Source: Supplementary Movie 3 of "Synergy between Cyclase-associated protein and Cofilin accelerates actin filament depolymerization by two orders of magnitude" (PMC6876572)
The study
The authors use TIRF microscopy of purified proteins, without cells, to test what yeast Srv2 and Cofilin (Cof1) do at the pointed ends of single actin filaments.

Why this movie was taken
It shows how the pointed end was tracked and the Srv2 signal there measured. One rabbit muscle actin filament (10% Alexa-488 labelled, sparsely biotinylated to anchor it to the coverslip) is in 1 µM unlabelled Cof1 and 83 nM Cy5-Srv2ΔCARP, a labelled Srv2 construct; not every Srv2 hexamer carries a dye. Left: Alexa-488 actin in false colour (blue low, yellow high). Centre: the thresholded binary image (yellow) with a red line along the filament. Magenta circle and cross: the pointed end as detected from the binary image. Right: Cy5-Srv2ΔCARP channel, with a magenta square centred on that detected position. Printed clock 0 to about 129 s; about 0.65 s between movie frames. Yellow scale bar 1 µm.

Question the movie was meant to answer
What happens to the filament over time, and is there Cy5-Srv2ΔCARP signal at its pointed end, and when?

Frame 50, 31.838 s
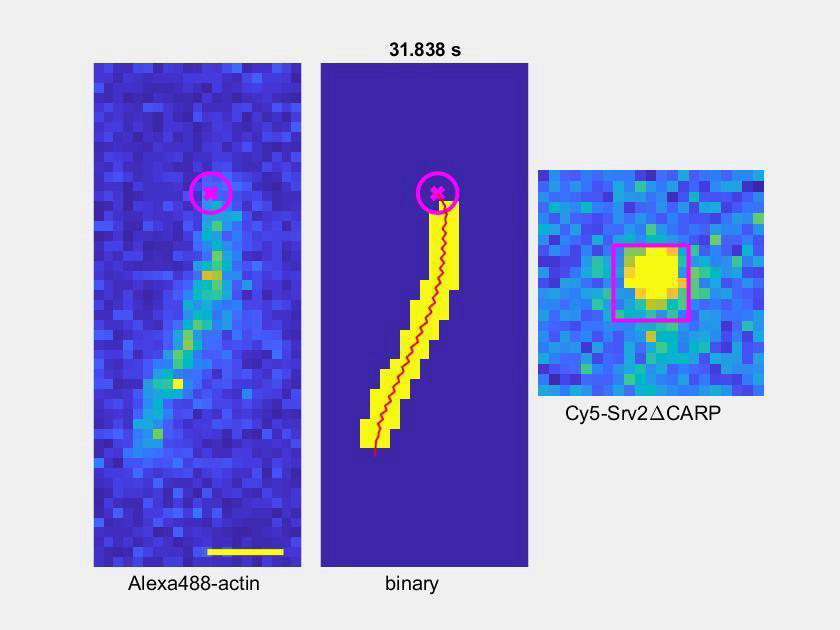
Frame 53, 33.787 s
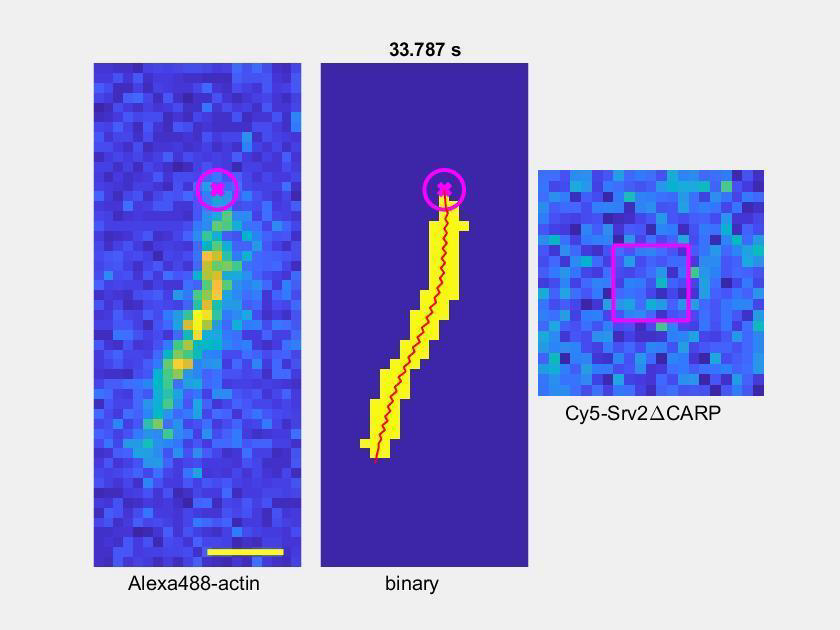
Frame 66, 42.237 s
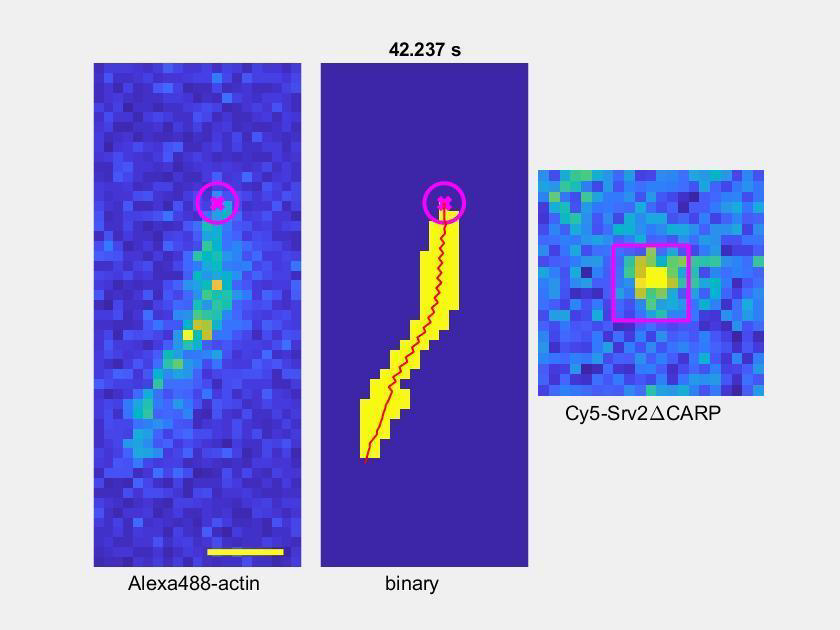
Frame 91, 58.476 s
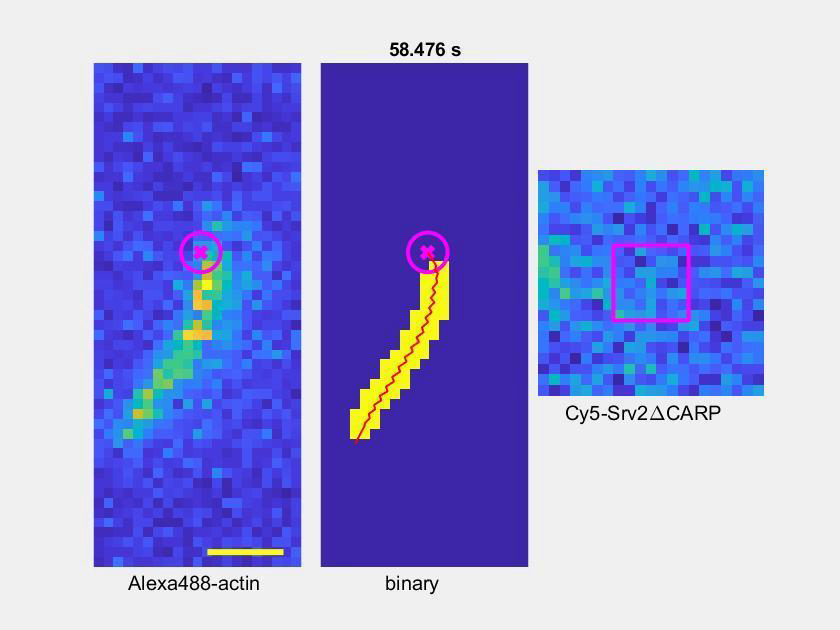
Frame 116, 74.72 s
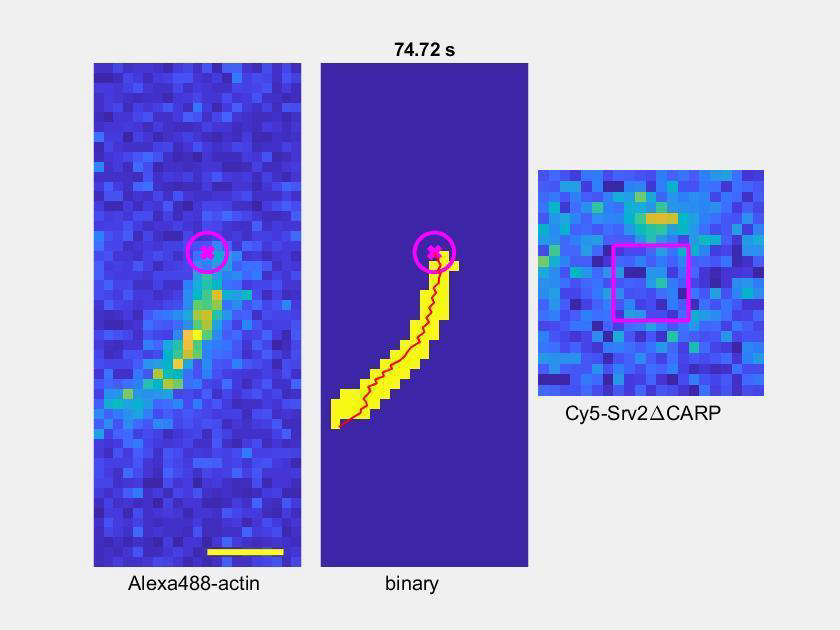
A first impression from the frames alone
The brightest 'tip' visit lies about where off-filament Srv2 signal recurs later: a fixed site the end passed through. Adding the Cy5 spot's offset within its tip-centred window to the tracked tip position puts the intense spot of 31.8-33.1 s within roughly 0.1-0.2 µm (sheet-reading error) of spots seen after the tip had left: near 70.2 s, 74.7 s, 92.3 s and probably 103.3 s. The 40.3, 42.2 and 47.4 s spots fall in the same few tenths of a µm. The earlier notes count the first group as end binding and the later group as surface sticking, but one glass site could supply both. Two readings follow: non-specific sticking inflates apparent tip occupancy between about 31 and 48 s, or a biotin anchor at this site keeps one or a few actin subunits after the end has passed, and Srv2 binds that cofilin-actin remnant. Srv2's known affinity for cofilin-actin makes the second possible; it is a guess, and no actin above background is visible there. Visits at 7-25 s lie further out and are less affected.

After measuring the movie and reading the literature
A sticky spot on the filament's vacated path
After one shrinking actin end had moved on, labelled Srv2 kept flashing briefly in one small patch of its old path (15 of 28 stray flashes), but the brightest earlier flash was centred about 0.3 µm from that patch and fits binding at the end better.

Limits first: this is one filament, and the controls that would identify the patch (bare glass, no biotin, no Cof1, labelled streptavidin) are not in the paper's movies.

The first reader suspected that the brightest "tip" visit, near 32 s, was a fixed spot on the glass. Movie 2 allows a direct test, because it shows the same filament with Cy5 in a fixed crop. Movie 3's windows lock onto it and a stuck spot shows almost no drift.

Part of the observation stands. After the end had left, 15 of 28 stray Srv2 events fell in one small box of its former path; 300 random scatters never put more than 6 in any box. Vacated rows 4-10 stayed quiet. Control squares were on for at most 4% of frames, the patch for 15-22%.

The headline is not supported. The bright visit is 0.30 µm from the patch's centre, though 3 of 14 patch events are within 0.2 µm. It lies between two estimates of the pointed end and is brighter than all 14. The six visits at 31-48 s last a median 1.3 s, like early (1.56 s) and late (1.04 s) tip visits; patch visits last 0.26 s, the sampling limit. Occupancy is flat, 0.46 then 0.45-0.49. Because the end swept the whole path, a later spot there always coincides with some visit.

Against this reading: the dwell difference fades at a strict threshold (p 0.20), the interval allows an occupancy rise of about 0.15, a looser test showed about 0.1, and the end's position is uncertain by up to 2 px at 31-60 s. Visits at 39-49 s overlap the patch and cannot be assigned. The concern is fairer at 48-66 s, when Cy5 spots linger as the end crosses and occupancy peaks at about 0.67.

The cause of the patch is untested. A surface or anchor site is my inference. A small anchored actin remnant is possible, but no actin excess is seen. Four earlier flashes lie 0.32 µm further along, on the filament, which fits neither idea cleanly.

The paper plots the 32 s peak (Supplementary Fig. 6), drops values above 8,000 (Supplementary Fig. 7), and shows one unmarked flash away from the tip in Fig. 4b. It does not test the vacated path in the parts read. Off-target binding is a standard problem in this method; the nearest paper opened is PMC9183235. What is left as new is this patch's description.

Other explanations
A. One fixed site supplied the intense visit and the later spots (about 10-15%). For: 3 of 14 patch events are within 0.2 µm, including 70.2 and 103.4 s in the named frames; the spot barely moves in 1.9 s. Against: 0.30 µm from the centroid, brighter, longer. Lack of motion does not decide (about 0.3 px expected). Coincidence is weak evidence: every path position from y 8 to 20 is within 0.8 px of some visit.
B. Anchored actin remnant binding Srv2 (about 10%). For: filaments anchored along their length, 0.5% biotin-actin, roughly one biotin per 0.5 µm (inference); activity strongest after the end passes. Against: actin signal 22.0 at the site, flanks 20.8-23.4, though a few subunits at 10% label could be invisible; some activity nearby before arrival; rows 4-10 silent.
C. The intense spot is an aggregate or several hexamers (about 30%; compatible with the tip). For: a similar saturated spot of about 2 s appears off the filament at 116.5 s; the authors removed such outliers. Against: random landing on the tip is unlikely.
D. Drift or registration error: not supported.

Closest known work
PMC9183235 (Tapqir; passages opened) is nearest: off-target spots in single-molecule colocalisation, handled with random control locations and spot position. Same problem; it models non-specific binding as uniform over the surface, whereas here 15 of 28 stray events fall in one patch on the target's path. PMC6876572 (source, opened): same filament and peak, no fixed-site analysis. PMC6876575 (passages opened): N-CAP-GFP at pointed ends for about 0.4 s, full-length CAP sticking to coverslips; no vacated-path analysis in those passages. PMC10692737, PMC13703239 (openings only): CAP at barbed ends. Left as new: only the description of this patch on one filament.

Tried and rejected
Drift and misregistration: rejected. Visible actin remnant: none above flanks. Every vacated position binding Srv2: no. Chance clustering with a box chosen afterwards: not reached in 300 scatters. Dwell difference as a mere time effect: late tip visits also outlast patch visits at 3.5 and 4.5 sigma (p 0.011, 0.009), not clearly at 6 sigma (p 0.061). Raised occupancy at 31-48 s: not detected, but a rise of about 0.15 cannot be excluded. Motion of the bright spot: cannot decide. The Movie 2 asterisk contaminated the first kymograph and was masked.

